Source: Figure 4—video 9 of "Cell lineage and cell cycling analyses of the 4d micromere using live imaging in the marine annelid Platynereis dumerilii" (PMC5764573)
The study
The authors film living embryos of a marine annelid by confocal microscopy and follow by hand the descendants of one early cell, 4d, whose two daughters are the left and right mesoblasts, ML and MR.

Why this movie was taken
It highlights one branch of the ML lineage, 6ml, a daughter cell from the sixth division of ML. The embryo (Sample A) was injected at the four-cell stage, in the D quadrant only, with mRNAs for HistoneH2A-mCherry (nuclei), mVenus-Cdt1(aa1-147) (a nuclear cell cycle reporter) and EGFP-caax (membranes); the uninjected part stays dark. Fluorescence is shown in grey. Coloured spots are tracking marks placed in Imaris, not fluorescence: blue, ML lineage; yellow, 6ml and its descendants; orange, some MR cells, only partly traced; pink, putative primordial germ cells. Single 3D lateral view, probably posterior right and dorsal up. Imaged about every 10 min for about 12 h from 8 h post-fertilization, warmer than the standard 18°C; the clock shows elapsed time. Scale bar 20 µm. The file may include a rotation of the view.

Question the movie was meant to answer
Where do the descendants of 6ml go, and how are they arranged relative to the rest of the ML lineage?

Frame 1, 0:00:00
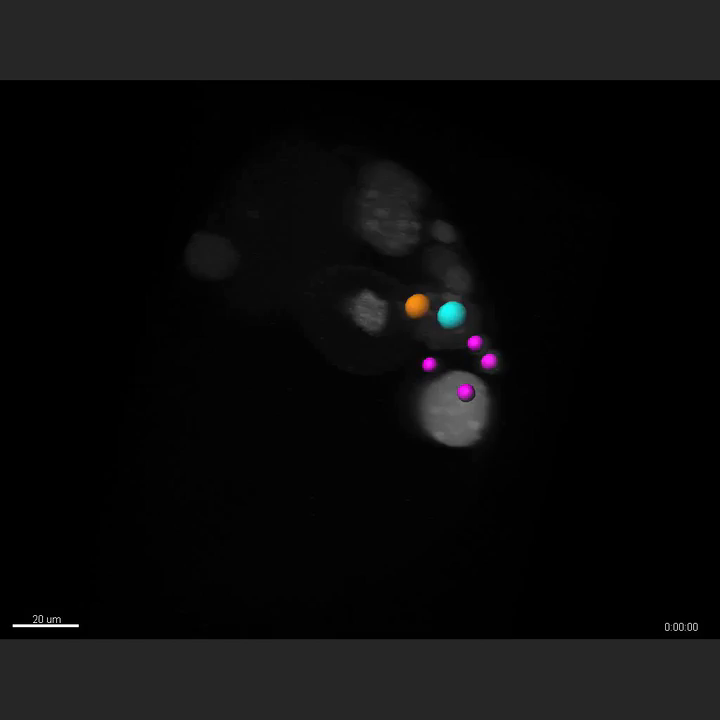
The four-cell-stage injection labelled only the D quadrant, the part of this spirally cleaving embryo that produces 4d, so most of the embryo is dark. In *Platynereis*, 4d divides into the left and right mesoblasts, ML and MR. Each is known to bud off two small putative primordial germ cells (pPGCs), then divide repeatedly and asymmetrically, adding daughters that build the mesodermal bands on either side of the trunk. Birth order is thought to relate to position and fate, so following 6ml tests where one mid-series daughter's clone ends up within the left band.

The lineage is now at an early stage. ML and MR appear as one tracked cell each, lying side by side, and four pPGCs cluster next to them. That count fits two pPGCs per mesoblast, so those divisions were probably finished before filming. No 6ml mark is present, so the tracked branch has not yet been born.

The large, bright nuclei belong to other D-quadrant descendants, probably including ectodermal precursors. The pPGC mark over the brightest one may simply overlap it in depth. HistoneH2A and Cdt1 both label nuclei and share one grey scale, so brightness alone cannot give cell cycle phase.

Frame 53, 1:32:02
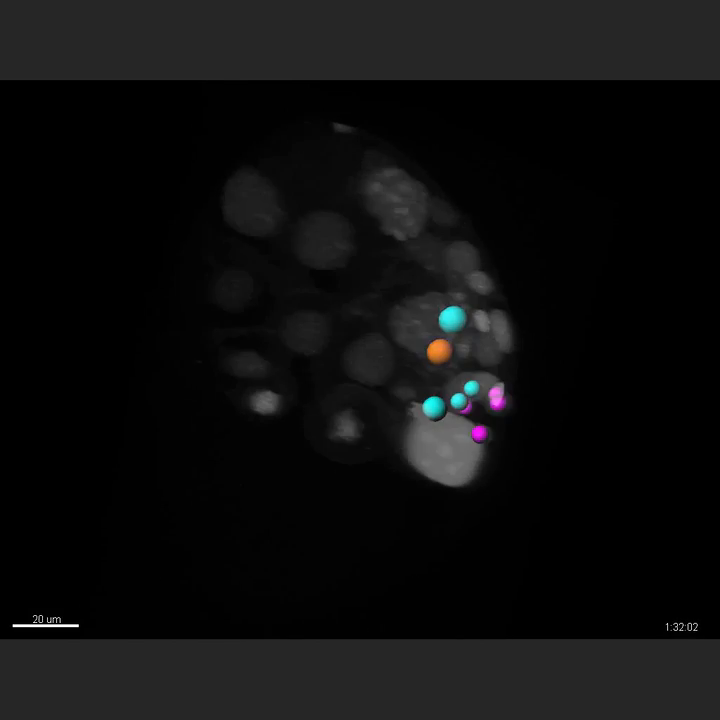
ML is now dividing in a stem-cell-like series: one cell keeps the mesoblast identity while marked daughters accumulate beside it. One daughter is marked by about 0:13, a second by 0:41 and a third by 1:10, or roughly one every half hour. All three lie between ML and the large bright nucleus, near the pPGCs. If the pPGCs of this side are the first two daughters, these are 3ml to 5ml, and companion tracks of this embryo do mark 4ml and 5ml among them, making 6ml next; no 6ml mark has appeared. The third has a larger spot, which may mean a less unequal division. MR keeps a single mark, but it is only partly traced, so that does not show it stopped dividing.

The labelled D-quadrant tissue is also spreading ventrally over the dark, unlabelled part, its edge advancing about 12 µm and carrying the pPGCs a similar distance. Epiboly is the likely cause, since *Platynereis* micromeres are known to overgrow the macromeres [PMC3348064].

The four pPGCs have not multiplied. EdU given after 8 hours post-fertilization never labelled them in other embryos [PMC3348064], so a cell cycle arrest is likely.

Elsewhere, condensed chromosomes and more small surface nuclei show other D-quadrant cells dividing. The large bright nucleus stays undivided, so it may be the 4D macromere rather than an ectodermal precursor. The pPGC mark once over it moved off, supporting depth overlap.

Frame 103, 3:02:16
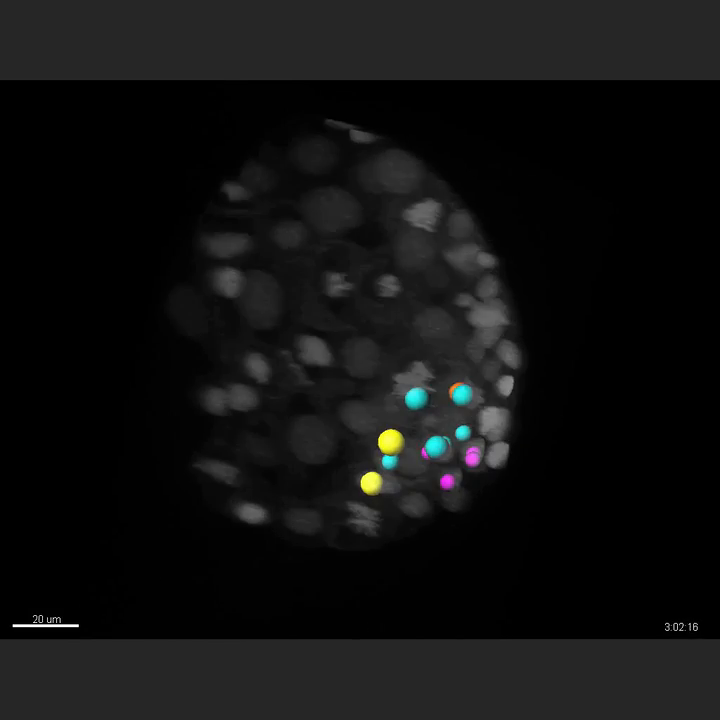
ML has now produced 6ml, and this daughter is itself proliferating. 6ml is marked by about 1:50 on ML's probable anterior side and splits by about 2:41 into two cells with similar marks, suggesting a near-equal division unlike the earliest buds. Its daughters then separate and shift ventrally, so one is now the foremost marked ML-lineage cell. This could be active migration, but the labelled tissue also keeps spreading ventrally, its edge advancing about another 15 µm, so epiboly may carry part of the movement.

By about 2:23 ML has divided again, giving 7ml, which lies anterior to ML near MR. MR's lineage also gains a second mark by about 2:33, hidden again at the end of this interval. A further lineage mark appears beside the 6ml pair by about 3:02; companion tracks of this embryo identify it as one of two 5ml daughters. The band is therefore growing by new ML daughters and by division of older ones. The four pPGCs have still not multiplied.

The large bright nucleus loses its envelope around 2:00, its nuclear reporter spilling into the cell around condensed chromatin, and gives way to smaller nuclei. It evidently divided, so my suggestion of a quiescent 4D macromere is weakened; an ectodermal precursor fits better, although its lineage is not marked. Widespread mitoses show the other D-quadrant cells multiplying too.

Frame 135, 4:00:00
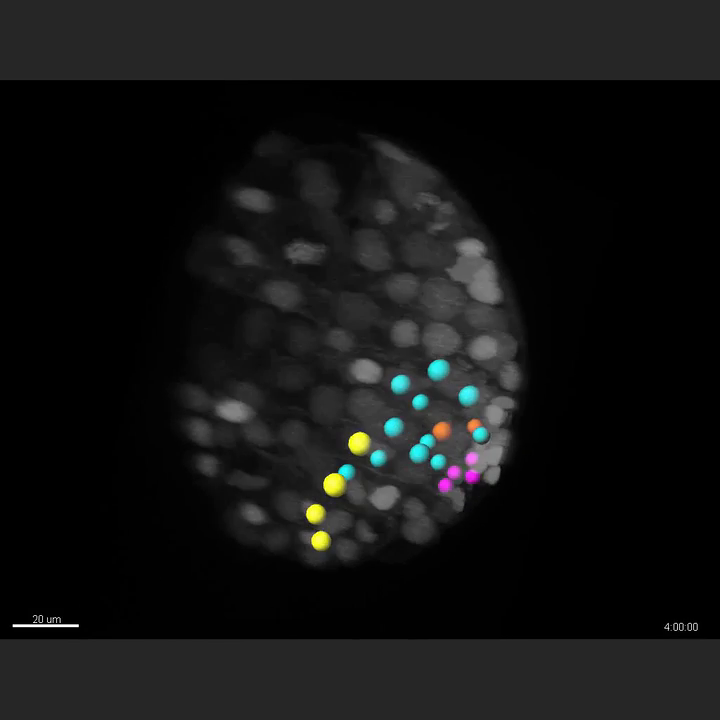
The 6ml clone is growing into a chain along the anterior edge of the left mesodermal band, reaching ventrally. Its two cells divide out of step: the more dorsal one splits by about 3:31, the ventral one between about 3:53 and 4:00, making four. Given 6ml's split by about 2:41, these cycles last very roughly 50 to 80 minutes. The sisters separate largely along the chain, so oriented division alone could lengthen it. The labelled tissue edge advances about 9 µm farther ventrally, so epiboly probably contributes to the ventral advance, perhaps with active migration.

ML itself divides again by about 3:13. Companion tracks of this embryo show that this gives 8ml, which lies dorsally, and a small posterior cell, 8ML, which keeps the mesoblast name and remains beside an MR-lineage cell at the posterior end.

The rest of the ML lineage mostly lies behind the 6ml front and expands from about six marked cells to eleven, three of them added in the last twenty minutes, as 5ml, 7ml and 8ml descendants divide alongside one another. Both MR-lineage marks are visible.

The four pPGCs remain undivided and clustered posteriorly, strengthening the case for arrest.

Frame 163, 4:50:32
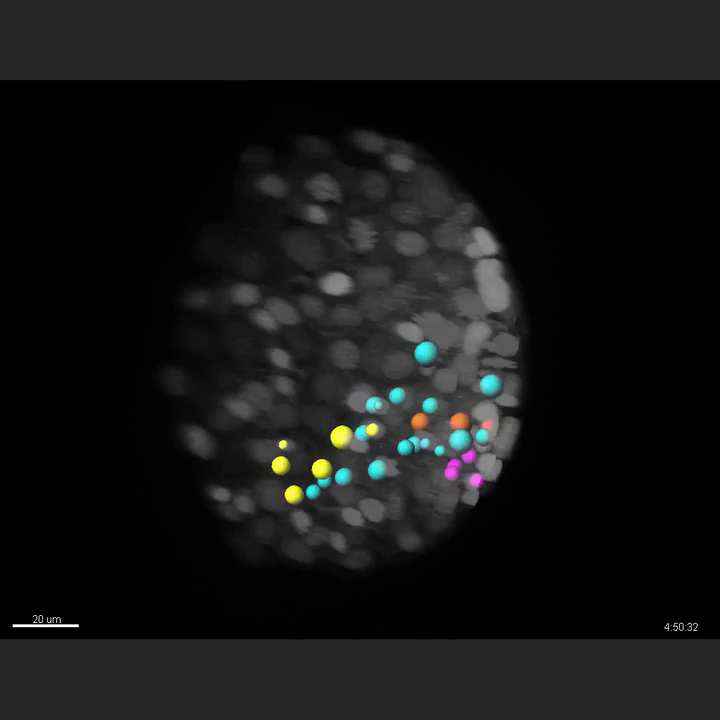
The 6ml clone stays at the anterior front of the left band, and its divisions now appear less even. Its two dorsal cells, born by about 3:31, probably divide by about 4:22 and 4:32, a cycle of roughly an hour. Each gains a neighbour with a much smaller mark, suggesting unequal division, if mark size follows cell size. The two ventral cells stay undivided, giving six in all.

The single file becomes a looser cluster. Its ventral tip shifts anteriorly and roughly 14 µm dorsally while the pPGCs hold their place, so the ventral advance I described has reversed. The labelled tissue edge does not retreat with it, so the clone is moving relative to the tissue around it. Together with ML-lineage cells strung out behind it, this makes the band more anteroposterior. Cell rearrangement or pulling by the surrounding tissue could contribute, as well as division.

The rest of the ML lineage grows from eleven to about seventeen marked cells, several small ones near the pPGCs. One large cell, a 7ml descendant in companion tracks of this embryo, instead moves dorsally away, so not every descendant joins the extending rows. MR-lineage marks rise to three, while the pPGCs remain four.

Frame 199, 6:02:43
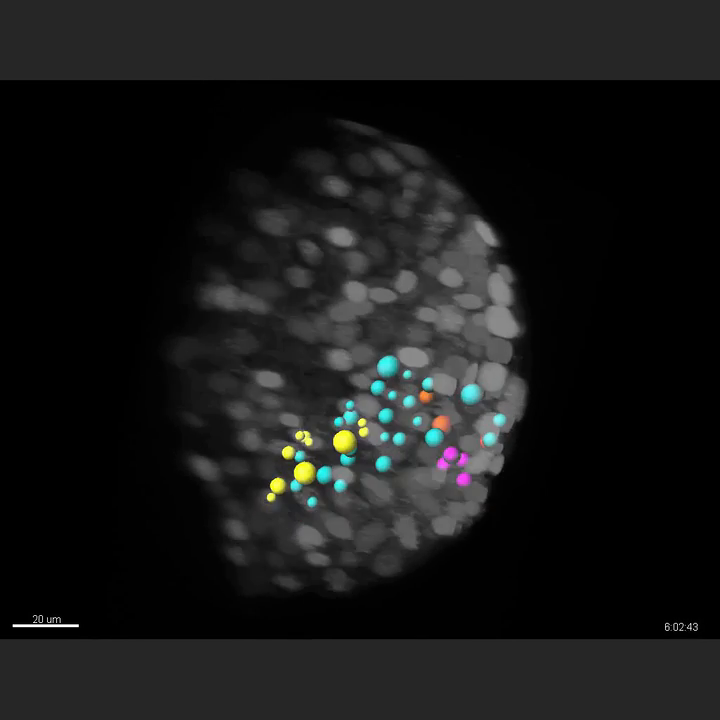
The 6ml clone grows from six to ten cells while staying at the anterior-ventral end of the left band, and it seems to do so mainly by unequal divisions. Its four larger cells persist, and small cells gather near them: three in a dorsal-anterior cluster, two just behind the largest cell and one at the ventral tip. The tip cell appears by about 5:23, probably budded from its ventral neighbour. Some small cells may themselves have divided. If mark size follows cell size, several 6ml cells are repeating ML's budding pattern on a smaller scale.

The rest of the ML lineage rises from about seventeen to twenty-five cells, widening the rows into a sheet. A few of its cells now lie among the 6ml cells, so the clonal boundary is not sharp, unless they overlap only in depth. The large dorsal cell I described as leaving now borders this sheet, having shifted anteriorly as smaller cells filled in beside it. The four pPGCs still do not divide.

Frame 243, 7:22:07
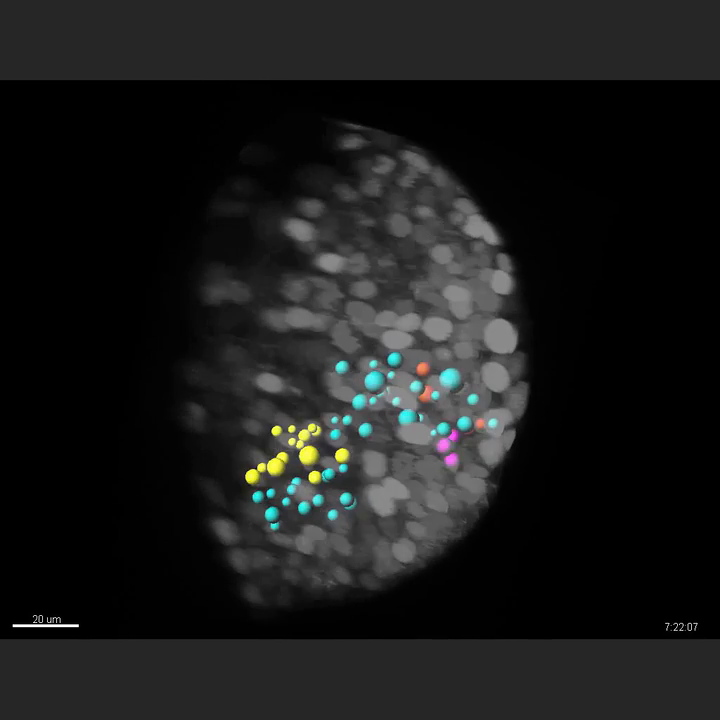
The left mesodermal lineage is separating into two blocks, with the 6ml clone forming the dorsal-anterior part of the front one. Between about 6:28 and 6:42 a gap opens behind 6ml, after which only a few ML-lineage cells bridge to the posterior-dorsal block beside MR's descendants. The largest 6ml cell moves roughly 10 µm farther from the pPGCs while nearby ectodermal nuclei hold their place, so this is not simply the embryo turning. Migration, rearrangement or tissue stretching could drive it; the early-born and later-born parts of the band may be parting.

The 6ml clone grows from ten to about fourteen cells. Medium-sized cells appear beside its two largest, suggesting less unequal divisions than before, and small cells gather dorsally. Other ML-lineage cells now lie mainly ventral to the clone, so the mixing I noted was probably depth overlap or temporary.

The rest of the ML lineage reaches roughly thirty-seven cells. The pPGCs shift slightly dorsally without multiplying; one is probably hidden now.

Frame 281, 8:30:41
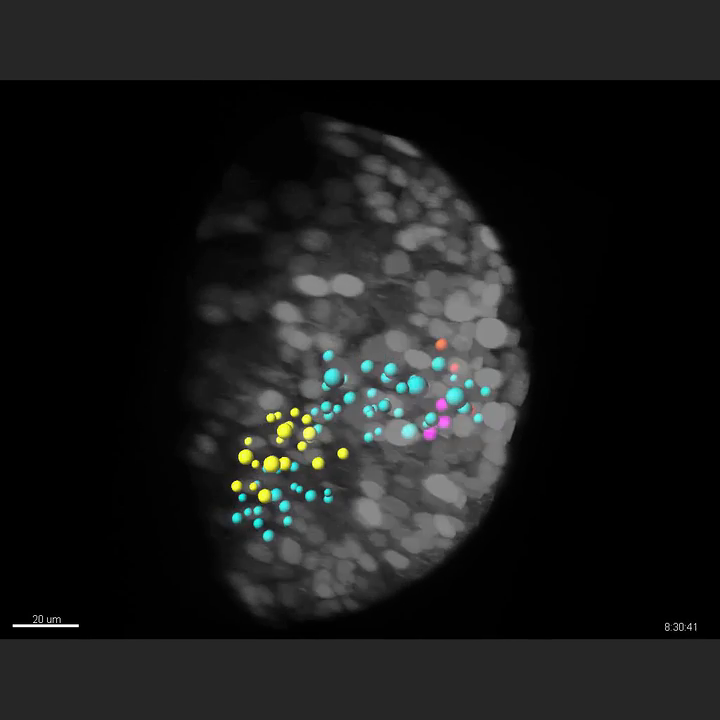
The left band now looks like one bent chain of clones rather than two parting blocks, with 6ml as the middle segment. The posterior part sends a cluster of about six ML-lineage cells up to 6ml's dorsal-posterior edge, and its large anterior cell moves about 10 µm toward 6ml, so the separation I described was incomplete or temporary. The remaining anterior ML-lineage cells stay ventral to 6ml.

The 6ml clone grows from about fourteen to eighteen or nineteen cells and lengthens dorsoventrally from roughly 15 to 25 µm. Its ventral cells now interleave with neighbouring ML-lineage cells, unless they overlap only in depth. Its largest marks give way to more even ones, consistent with its big cells having divided down rather than keeping up indefinite budding. Division alone need not stretch the clone; rearrangement probably contributes.

The rest of the ML lineage reaches roughly forty-eight cells. All four pPGCs are visible again around 7:54, confirming that one had been hidden, and they shift dorsally without dividing.

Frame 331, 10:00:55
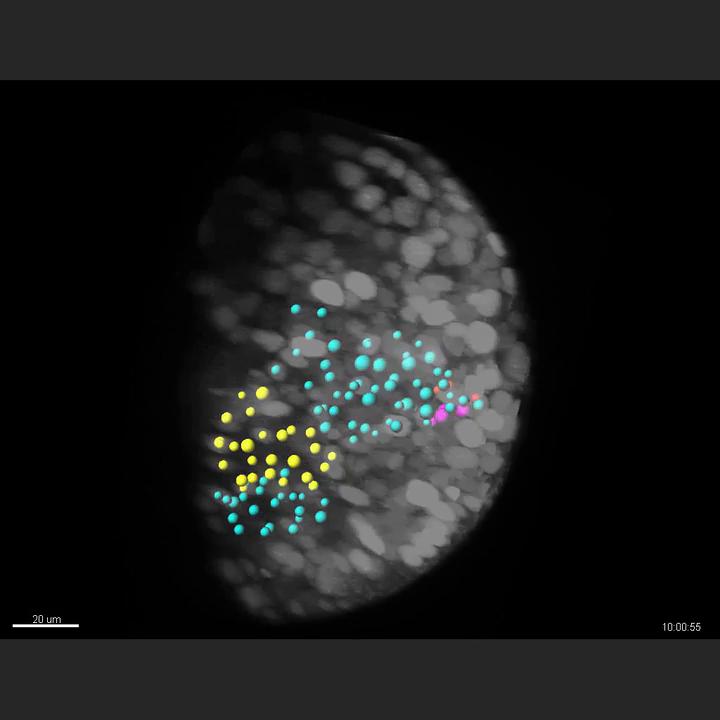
The 6ml clone is broadening into a compact patch in the middle of the left mesodermal band, growing from about eighteen to twenty-five cells. Its marks become smaller and more even as its big cells divide down. Its dorsal-anterior cells spread dorsally while its ventral edge holds, and only a few other ML-lineage cells now overlap that edge, so the interleaving I described was limited or partly depth overlap. Limited mixing would keep siblings together and could help clones occupy successive parts of the band, if ventral cells were born earlier and posterior ones later, which this view cannot show.

The rest of the lineage grows to about seventy cells. Its posterior part fans out: a leading cell heads dorsally, is replaced by two smaller ones by about 9:13, and this pair ends more than 10 µm higher, nearer an ectodermal nuclear pair that barely shifts. This favours migration or local rearrangement over embryo turning.

The pPGCs stay clustered beside MR's descendants without dividing.

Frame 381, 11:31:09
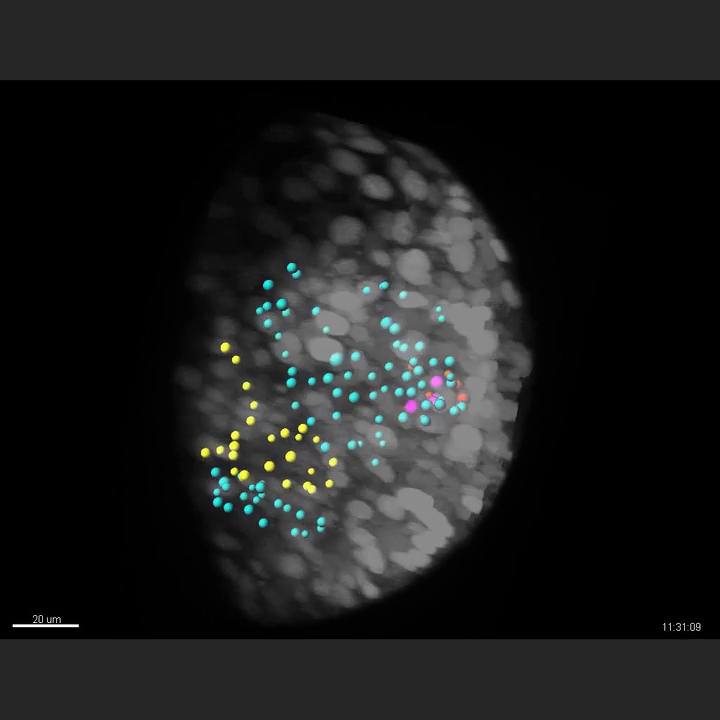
The 6ml clone keeps dividing while it changes shape. It grows from about twenty-five marked cells to about thirty by 10:40, then falls back to about twenty-five by 11:31. Two anterior cells lose their marks between about 11:02 and 11:13, and no cell death is seen, so tracking that ended or marks that became hidden probably explain the fall; the count cannot show that division slowed.

Its dorsal-anterior part thins into a file of about five cells, whose leading pair ends roughly 14 µm farther dorsally. The large leading cell gives way to a smaller one by about 10:40, as if it had divided, but the file extends farther than such a split would explain. Its ventral edge barely moves, so this looks like cell rearrangement or active migration.

The ML-lineage cells behind it do the same, moving their own leading cells about 12 µm dorsally, with a second, looser group spreading dorsally nearer the posterior. The rest of the lineage totals roughly eighty. Side-by-side extension of neighbouring clones could begin dividing the band into segmental blocks, but no segment boundary is visible. The 6ml clone still lies between the ventral-anterior and posterior ML-lineage groups, with little mixing.

The pPGCs stay within a patch of much the same width as in earlier hours, among posterior ML and MR descendants, without evident division.

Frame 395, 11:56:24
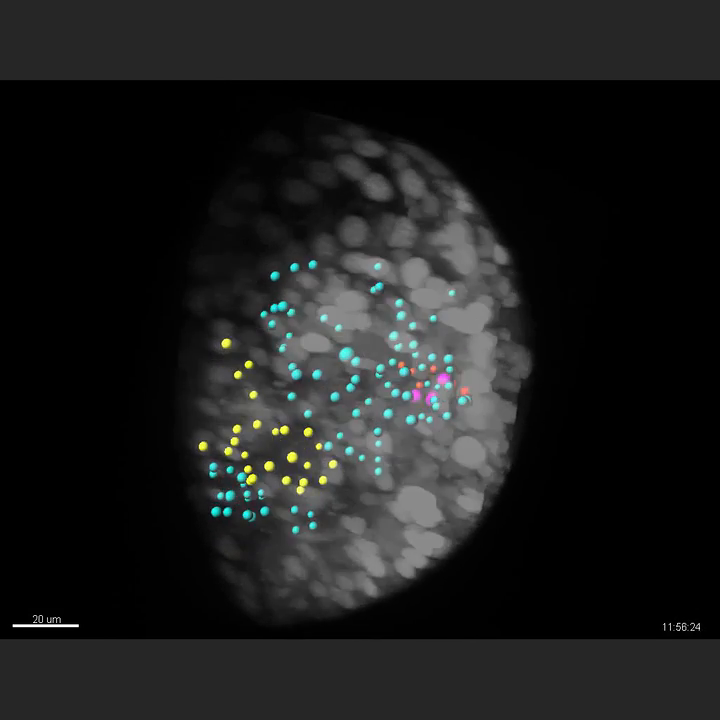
The 6ml clone ends the recording as a coherent sector of the left mesodermal band, and its dorsal extension has nearly stopped. It still has about twenty-five marked cells, but 25 minutes is shorter than its earlier cycles of roughly an hour, and marks were lost earlier, so this says little about division rate. The leading cell gains only about a micrometre, and two cells behind it slip side by side, so the file becomes staggered. That suggests cells exchanging neighbours rather than continuous outward crawling.

Extension continues mainly farther back: the posterior ML-lineage group advances its dorsal tip about 6 µm, and four cells behind 6ml form a short dorsoventral row. The ventral-anterior group is a compact cluster with four trailing cells.

Companion tracks of this embryo name these neighbours: the ventral-anterior group is 5ml, the sector directly behind 6ml is 7ml, the next is 8ml, and a few 8ML cells lie most posteriorly beside the pPGCs and MR descendants. The band is therefore laid out in birth order, earlier clones anterior and later ones posterior, with little mixing. These clones may prefigure segmental mesoderm, but no boundaries are visible. The pPGCs remain posterior without evident division.

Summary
The left mesoblast, ML, builds the left mesodermal band by budding off daughters one after another, which then multiply as local clones. It adds daughters about every half hour at first; 6ml is marked by about 1:50, 7ml by 2:23 and 8ml by 3:13. 6ml splits by 2:41, apparently near-equally, and makes a four-cell chain by 4:00. From about 4:22 it seems to bud small cells, reaching ten by 6:03. Its large cells then divide down, giving about twenty-five similar cells by 10:01 and about thirty by 10:40, before the marked number falls back to twenty-five, probably because some tracks end or marks are hidden.

Meanwhile the labelled D-quadrant tissue spreads ventrally over the unlabelled part, its edge advancing about 35 µm by 4:00 and about 50 µm by 8:31, when it nearly stops. This is probably epiboly. The 6ml clone first advances ventrally with it, but by 4:50 moves back dorsally. A gap behind the clone, open by 6:42, is bridged again by 8:31. By 11:31 the clone has extended a file of cells dorsally, probably by rearrangement or migration. The rest of the ML lineage reaches roughly eighty cells. The pPGCs show no evident division and stay clustered posteriorly beside MR and ML descendants.

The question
The 6ml descendants go to the anterior part of the left band and stay together. They form the front chain at 4:00, mix with a few other ML-lineage cells at 6:03, then make a patch by 10:01 with overlap mainly at its ventral edge. At 11:56 they lie between a ventral-anterior ML-lineage group and a larger posterior-dorsal one, with a file pointing dorsally.

Companion tracks of the same embryo show that the ventral-anterior group is 5ml and that 7ml, 8ml and 8ML follow behind in that order. So 6ml takes its place by birth order, as one of a series of coherent clones. One view still cannot fully separate mixing from depth overlap, and filming ends before any segment boundary is visible.

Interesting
1. The 6ml clone seems to change division mode: near-equal, then unequal, then more even. This could set its cell number or make different cell types. I am moderately unsure, because mark size may not follow cell size. Measuring daughter volumes from the membrane label would test it.

2. 6ml, 7ml and 8ml each extend cells dorsally, side by side, in the last two hours, 6ml's file by about 14 µm while its ventral edge holds. Parallel extension could turn birth-ordered clones into neighbouring segmental blocks. The movement is fairly sure; whether cells crawl or exchange neighbours is not. Whether division slows is unknown, because marks are lost. Blocking division or actomyosin separately would test what drives it.

3. The pPGCs show no evident division for nearly twelve hours while neighbours multiply. They move roughly 25 to 30 µm ventrally during the first three hours, then about as far dorsally after 4:00. Arrest is likely, since in other embryos EdU given after 8 hours post-fertilization never labels them [PMC3348064]. Passive transport by the surrounding tissue is a guess; ablating neighbouring cells would test it.

